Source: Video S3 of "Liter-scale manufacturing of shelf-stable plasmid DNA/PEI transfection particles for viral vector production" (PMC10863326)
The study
The authors make particles of plasmid DNA complexed with the cationic polymer PEIpro, used to transfect cells for viral vector production, and compare particles of different sizes.

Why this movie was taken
To follow particle uptake and endosomal escape in living cells. B16F10 cells expressing galectin-8 (Gal8)-mRuby3 (red) received 400-nm particles with 10% of the plasmid labelled with Cy5 (blue/cyan), at 1 µg DNA/mL in Opti-MEM; a companion movie shows 50-nm particles. Gal8 is spread through the cytosol and gathers around ruptured endosomes, where it forms bright puncta. Confocal, 63× lens, one focal plane (Z = 10) of a z stack, single panel, about 101 µm wide. Imaging began about 30 min after mounting and lasted 4 h in total; the frame interval is not stated. Scale bar 10 µm.

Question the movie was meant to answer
How do the Cy5 particles and the Gal8-mRuby3 signal in the cells change over time, when, and where?

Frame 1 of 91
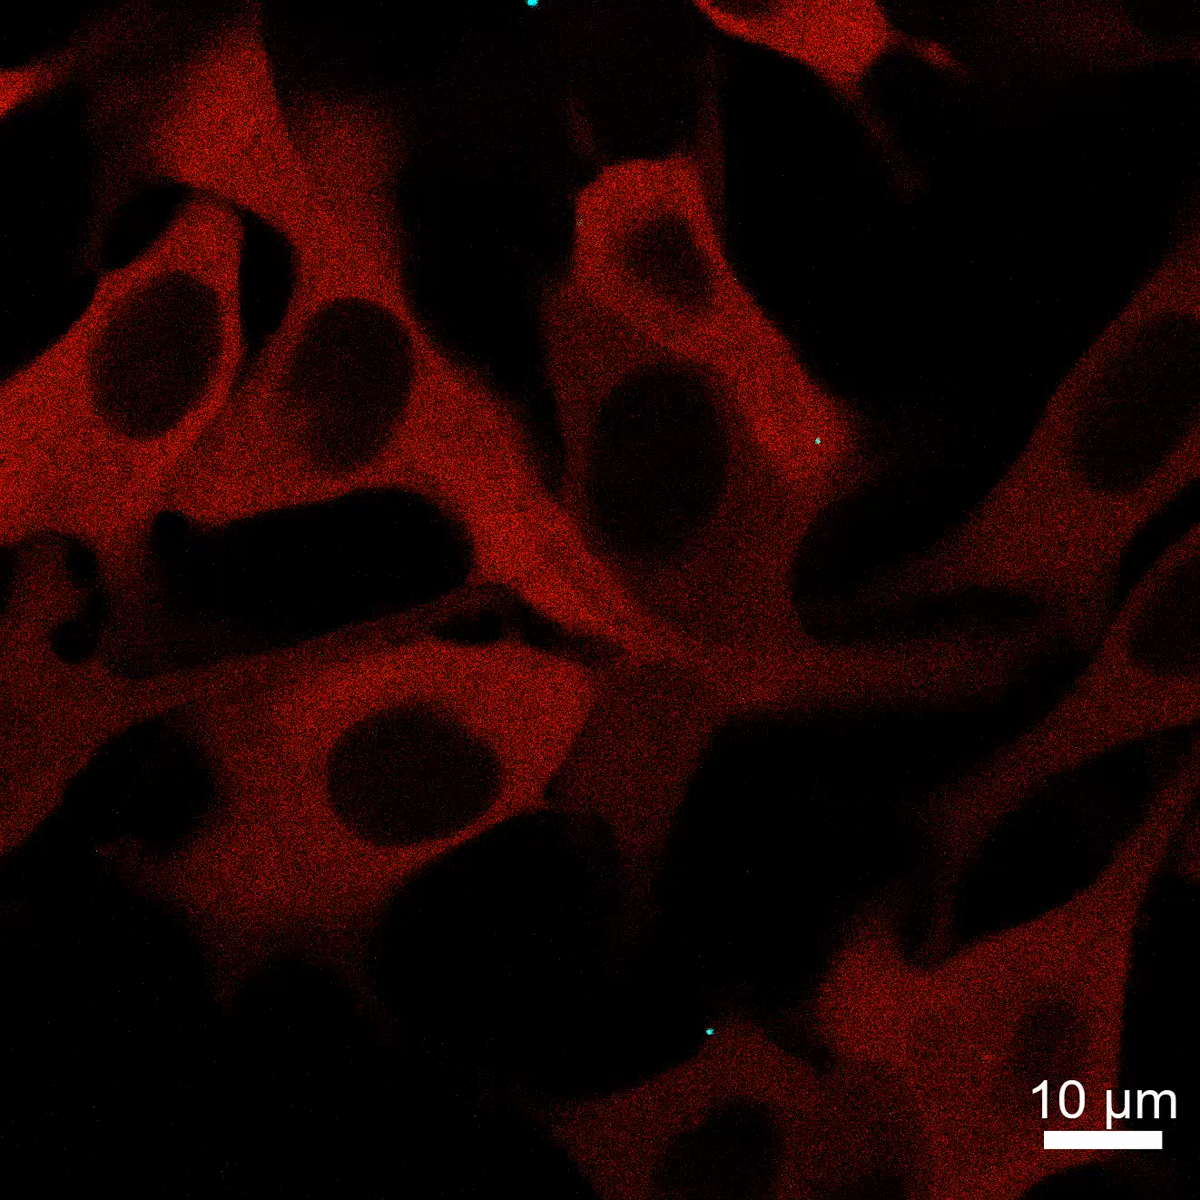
These B16F10 melanoma cells carry their own damage sensor: galectin-8 is a cytosolic lectin that binds sugars normally hidden on the inner face of endosomes. While endosomes stay intact, Gal8-mRuby3 has little to bind and remains dispersed; when a membrane tears, it reaches the exposed glycans and concentrates there as a bright spot. The experiment challenges this system with 400-nm PEI-DNA particles. From other work, such polycationic particles stick to anionic cell-surface proteoglycans, enter by endocytosis, and rupture some endosomes, probably through PEI's buffering and direct membrane strain. Plasmid must escape this way before it can reach the nucleus.

At present the endosomes show no sign of rupture. Gal8 fills the cytoplasm of the spread, overlapping cells smoothly, is largely excluded from their oval nuclei, and forms no clear puncta; differences in brightness between cells probably reflect expression level and thickness in this plane. Delivery has barely begun here: only a few Cy5 particles are in focus, one over the cytoplasm near a cell's margin, one at the edge of a lower cell, and one at the border of the field. The first has no Gal8 around it, so it is either on the surface or in an intact endosome; one plane cannot distinguish these.

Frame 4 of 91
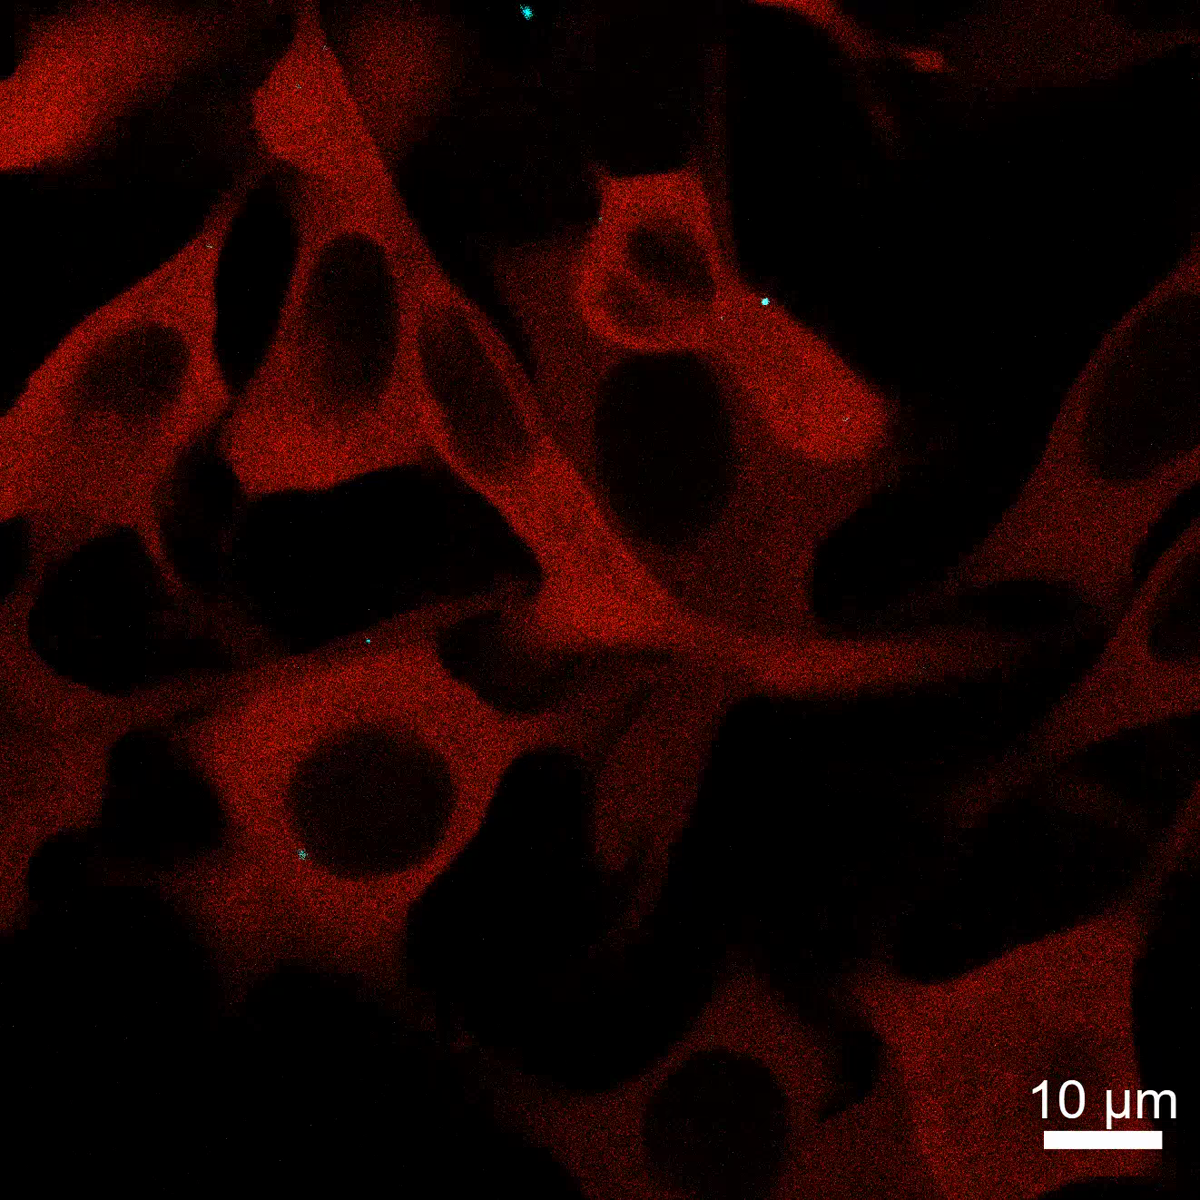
The cells are meeting more particles, but their endosomes still show no detectable rupture: Gal8 stays smoothly dispersed, with no spot or ring around any Cy5 signal. A bright particle has arrived at the margin of the upper central cell and persists over two frames, as expected for surface binding or early uptake. Another now lies in the cytoplasm close to a lower cell's nucleus. If internal, it is probably in an intact endosome, but it appears only in this frame, so inward transport cannot be inferred. The first particle has faded and the one at the lower cell's edge is gone, most simply because they left the plane.

The melanoma cells remain motile, reshaping the gaps between them. In the elongated cell, streaks give way to an oval, Gal8-poor nucleus, probably as its grooved surface and then its body enter the plane. The upper cell's nucleus now looks split by a band of cytoplasm, probably an infolding of its envelope rather than division.

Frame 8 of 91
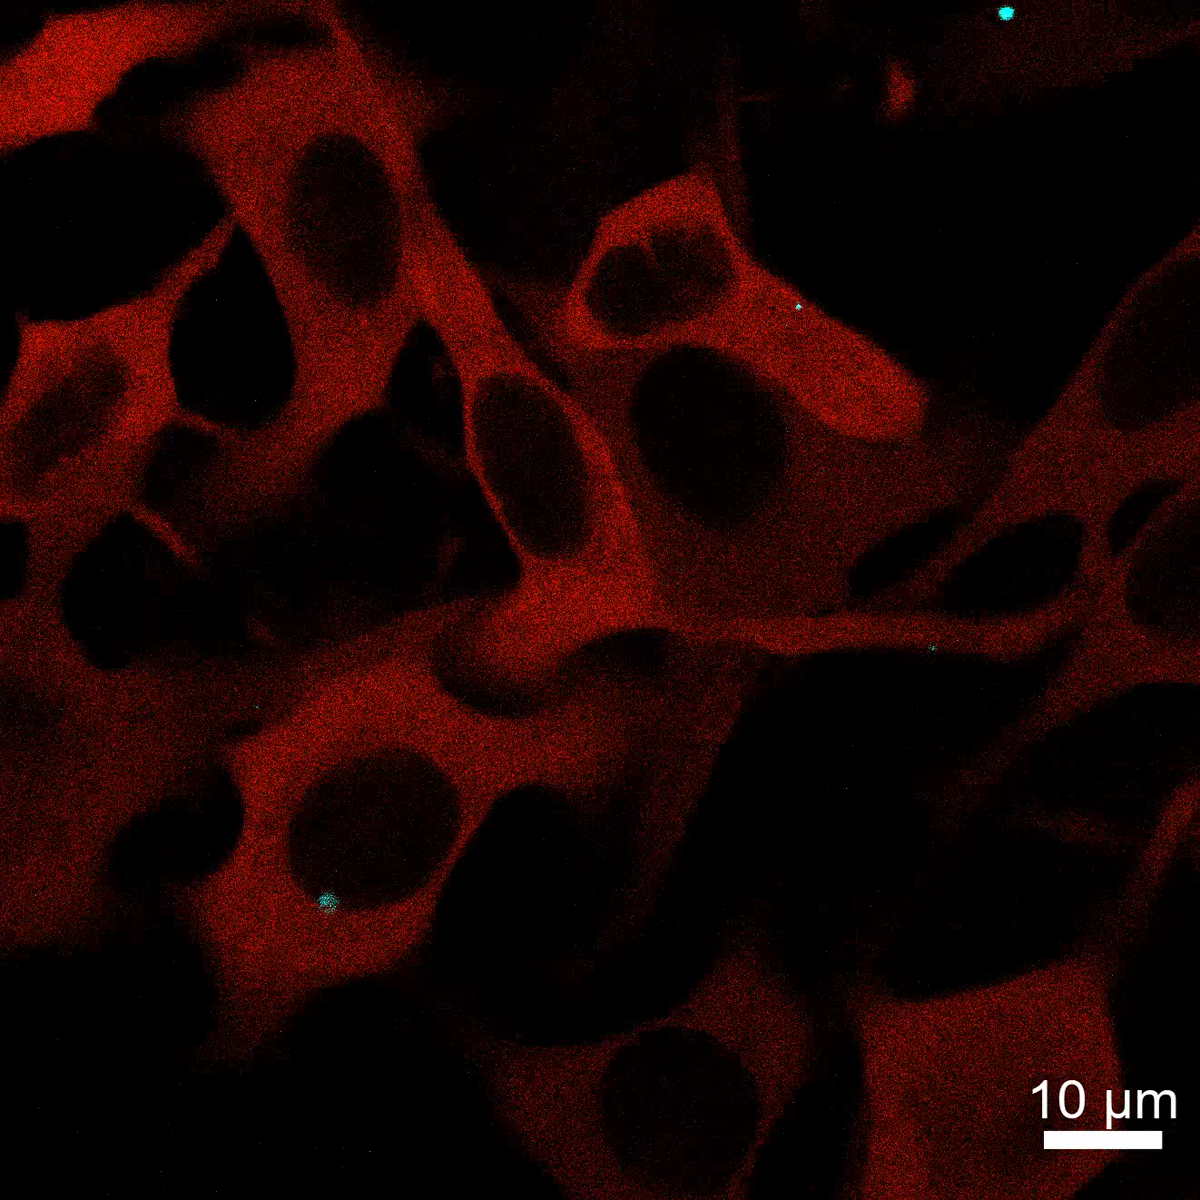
The cells are holding onto particles, yet their endosomes remain intact as far as Gal8 can report in this plane: its signal stays smoothly cytosolic, even beside the Cy5. The particle near the lower cell's nucleus can now be tracked. It keeps pace with this region of the cell, then abruptly lies against the nuclear rim with a broader, dimmer signal. Association with the cell is therefore likely, probably inside an intact endosome. The broadening could be defocus or clustering; without Gal8 it is not evidence of escape. The upper cell's margin particle fades and returns as the cell moves, consistent with attachment or uptake and drift in depth.

This plane misses the largest delivery so far. In the paper's depth projection of the same cells, two large Cy5 aggregates arrive in frame 7, one on the upper cell and one at its contact with the dimmer cell beside it. They appear within one frame interval, so they probably settled from the medium rather than assembled inside cells.

The melanoma cells are sliding past one another: the elongated cell's nucleus and its neighbour's move several micrometres in opposite directions, and a gap opens between the cell bodies. In the upper cell, the dividing band shortens to a notch, supporting a folded nucleus over division.

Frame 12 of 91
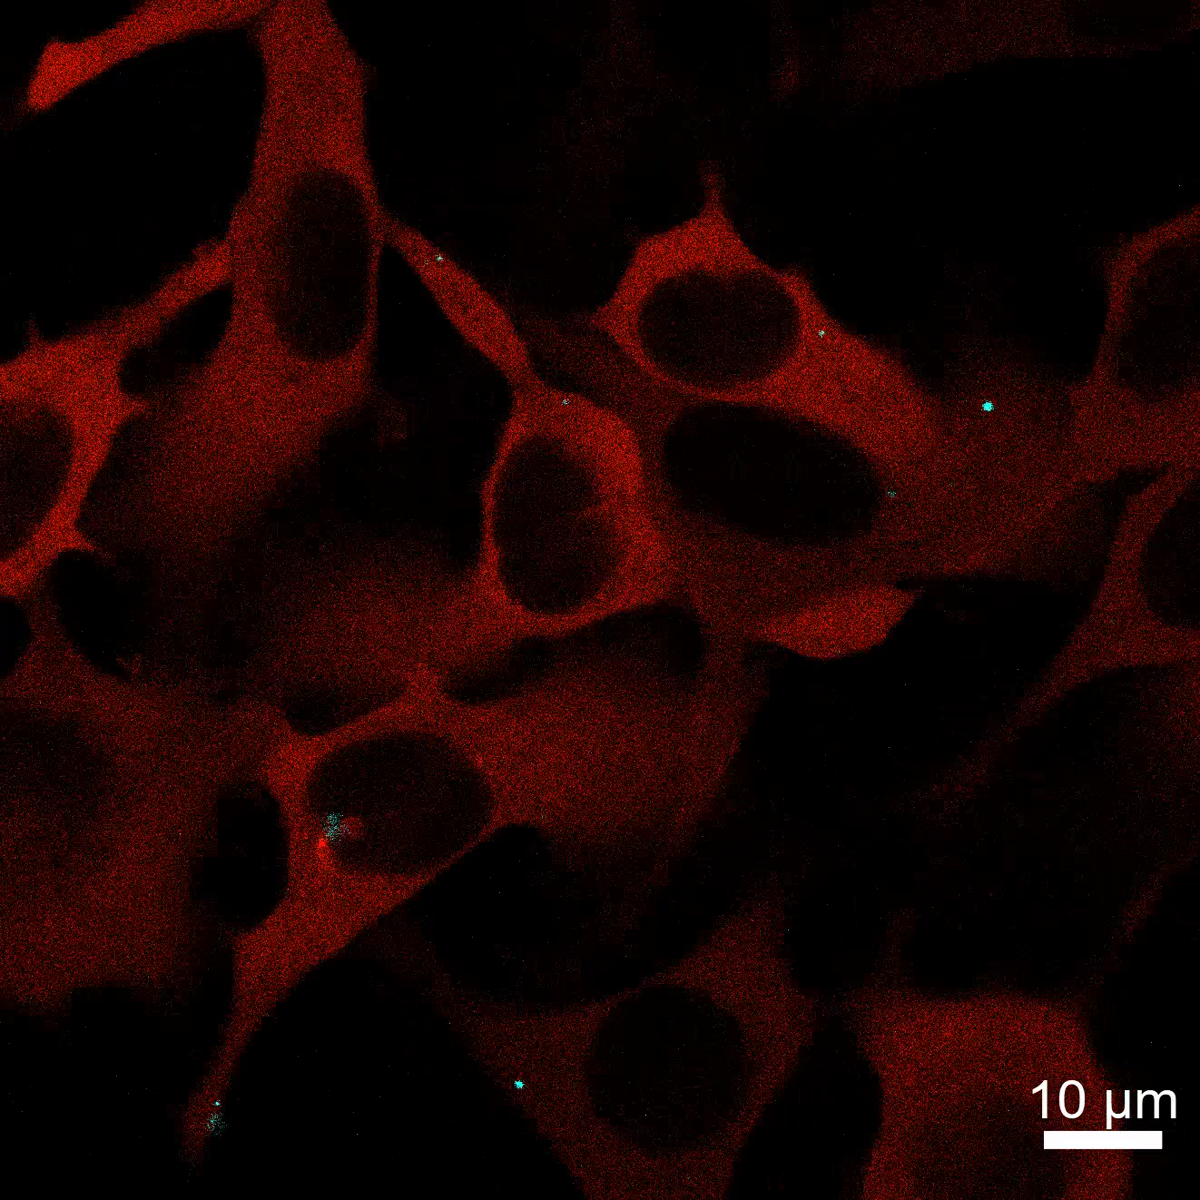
The first endosomes have ruptured, both in the lower cell. In this plane, the tracked particle sits compactly beside the nucleus without Gal8 in frame 9. One frame later Gal8 concentrates on and beside it, so the membrane tore within about one frame interval, exposing lumenal glycans to the cytosolic lectin. This places the particle inside an endosome that had been intact until then. Its earlier broadening, reversed in frame 9, was probably defocus. At another depth, the projection of the same cell shows a second particle over the nucleus gaining Gal8 in frame 9, so two endosomes of one cell failed almost together. I number later ruptures by what this plane shows.

At the in-plane rupture, Gal8 then resolves into smaller foci while Cy5 dims, spreads and partly separates from them. The damaged membrane may be fragmenting as the particle loosens or leaves it, but tilt or defocus could look similar. Overlap with the nuclear outline does not show nuclear entry; the cargo may lie in a nuclear indentation.

Rupture is selective so far: small Cy5 particles in the elongated cell's narrowing process and at the lower cell's tapering tail lack clear Gal8, so they are either still outside or in intact endosomes.

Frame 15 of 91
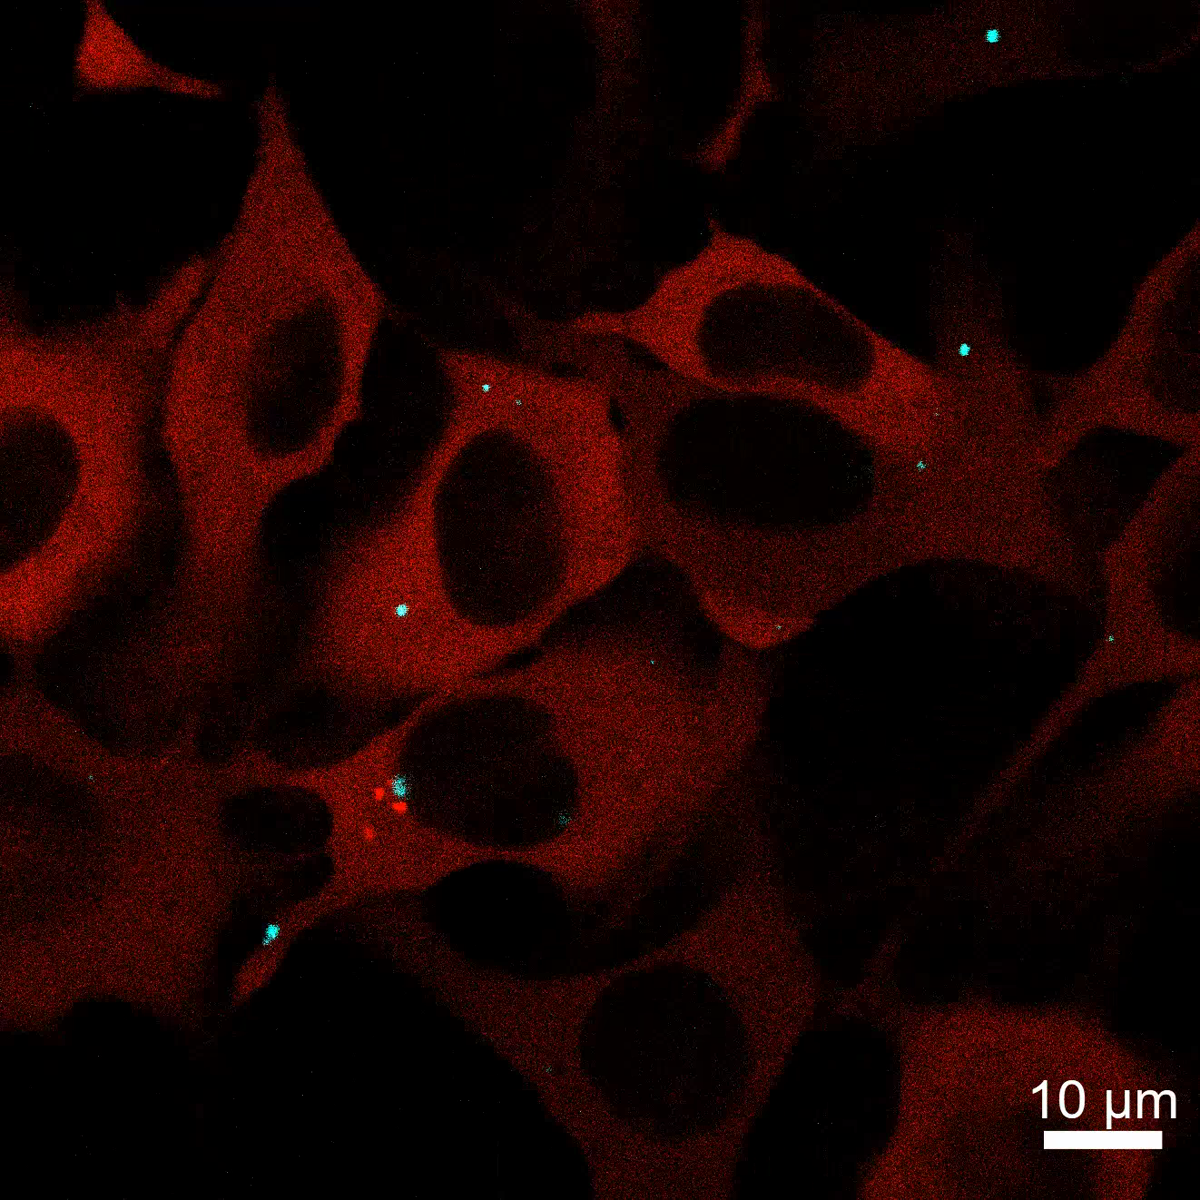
The rupture in the lower cell has left several separate Gal8-positive compartments, while its cargo stays largely together. Foci persist through the interval and spread a few micrometres into the perinuclear cytoplasm, consistent with pieces of damaged endosome moving apart, or with additional vesicles tearing. The Cy5 cluster remains beside the nucleus and is more compact again, so some of its earlier loosening was probably defocus. It now lies at the nuclear rim, which argues against nuclear entry; small amounts of freed plasmid would be hard to see.

Cell motility is carrying other particles inward. As the lower cell's tail shortens, its particle travels roughly 16 µm and ends up about 9 µm closer to the nucleus, which is itself moving; the elongated cell's process retracts with two particles, which end up near the nucleus. Moving with their cells indicates attachment or uptake. These particles lack Gal8, as does one on the lower cell's opposite side and a bright one newly in focus in the elongated cell's cytoplasm: any internalized ones are probably still in intact endosomes.

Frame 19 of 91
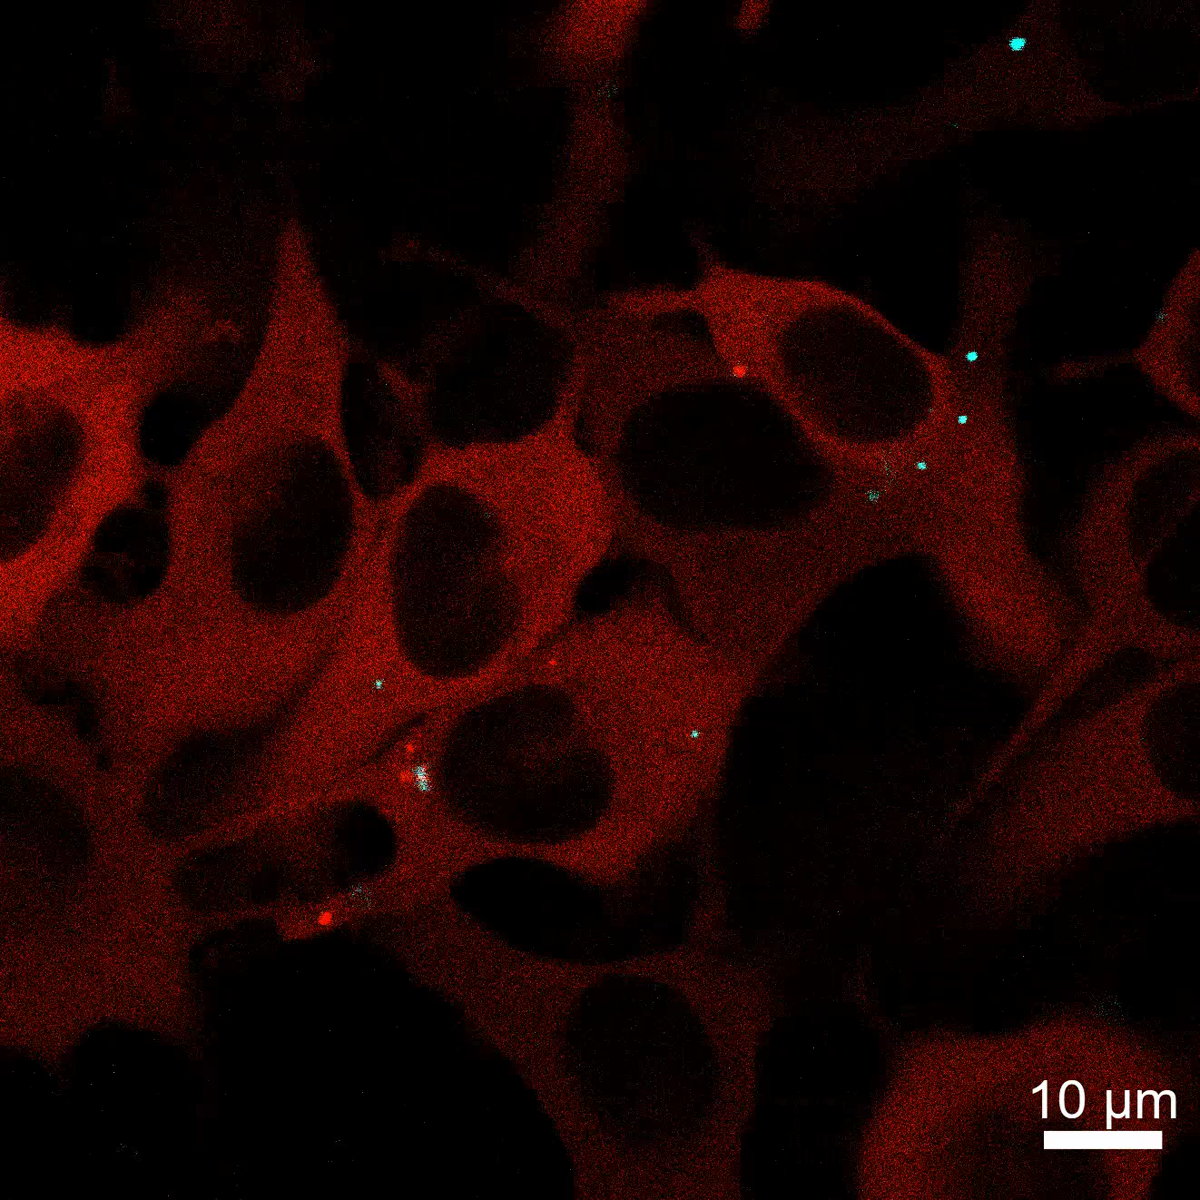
A second endosome has ruptured, again in the lower cell. The particle drawn in with the shortening tail still lacks Gal8 in frame 16, then carries a bright Gal8 focus in frame 17, so this particle too had been inside an intact endosome. Over the next two frames Gal8 and Cy5 separate by a few micrometres and Cy5 becomes faint and diffuse. That fits cargo leaving the torn membrane and loosening, though drift out of the plane could also dim it.

At the first rupture, Gal8 foci keep rearranging beside the nucleus, while the Cy5 cluster stays together in the cytoplasm, partly overlapping Gal8. Damage therefore has not dispersed this cargo.

A Gal8 spot without Cy5 now appears near the upper cell's nucleus. It may mark a rupture whose particle is out of focus or weakly labelled, but it is seen only once. Particles gathering in that neighbourhood, and those in the elongated cell, show no clear Gal8, so rupture remains selective.

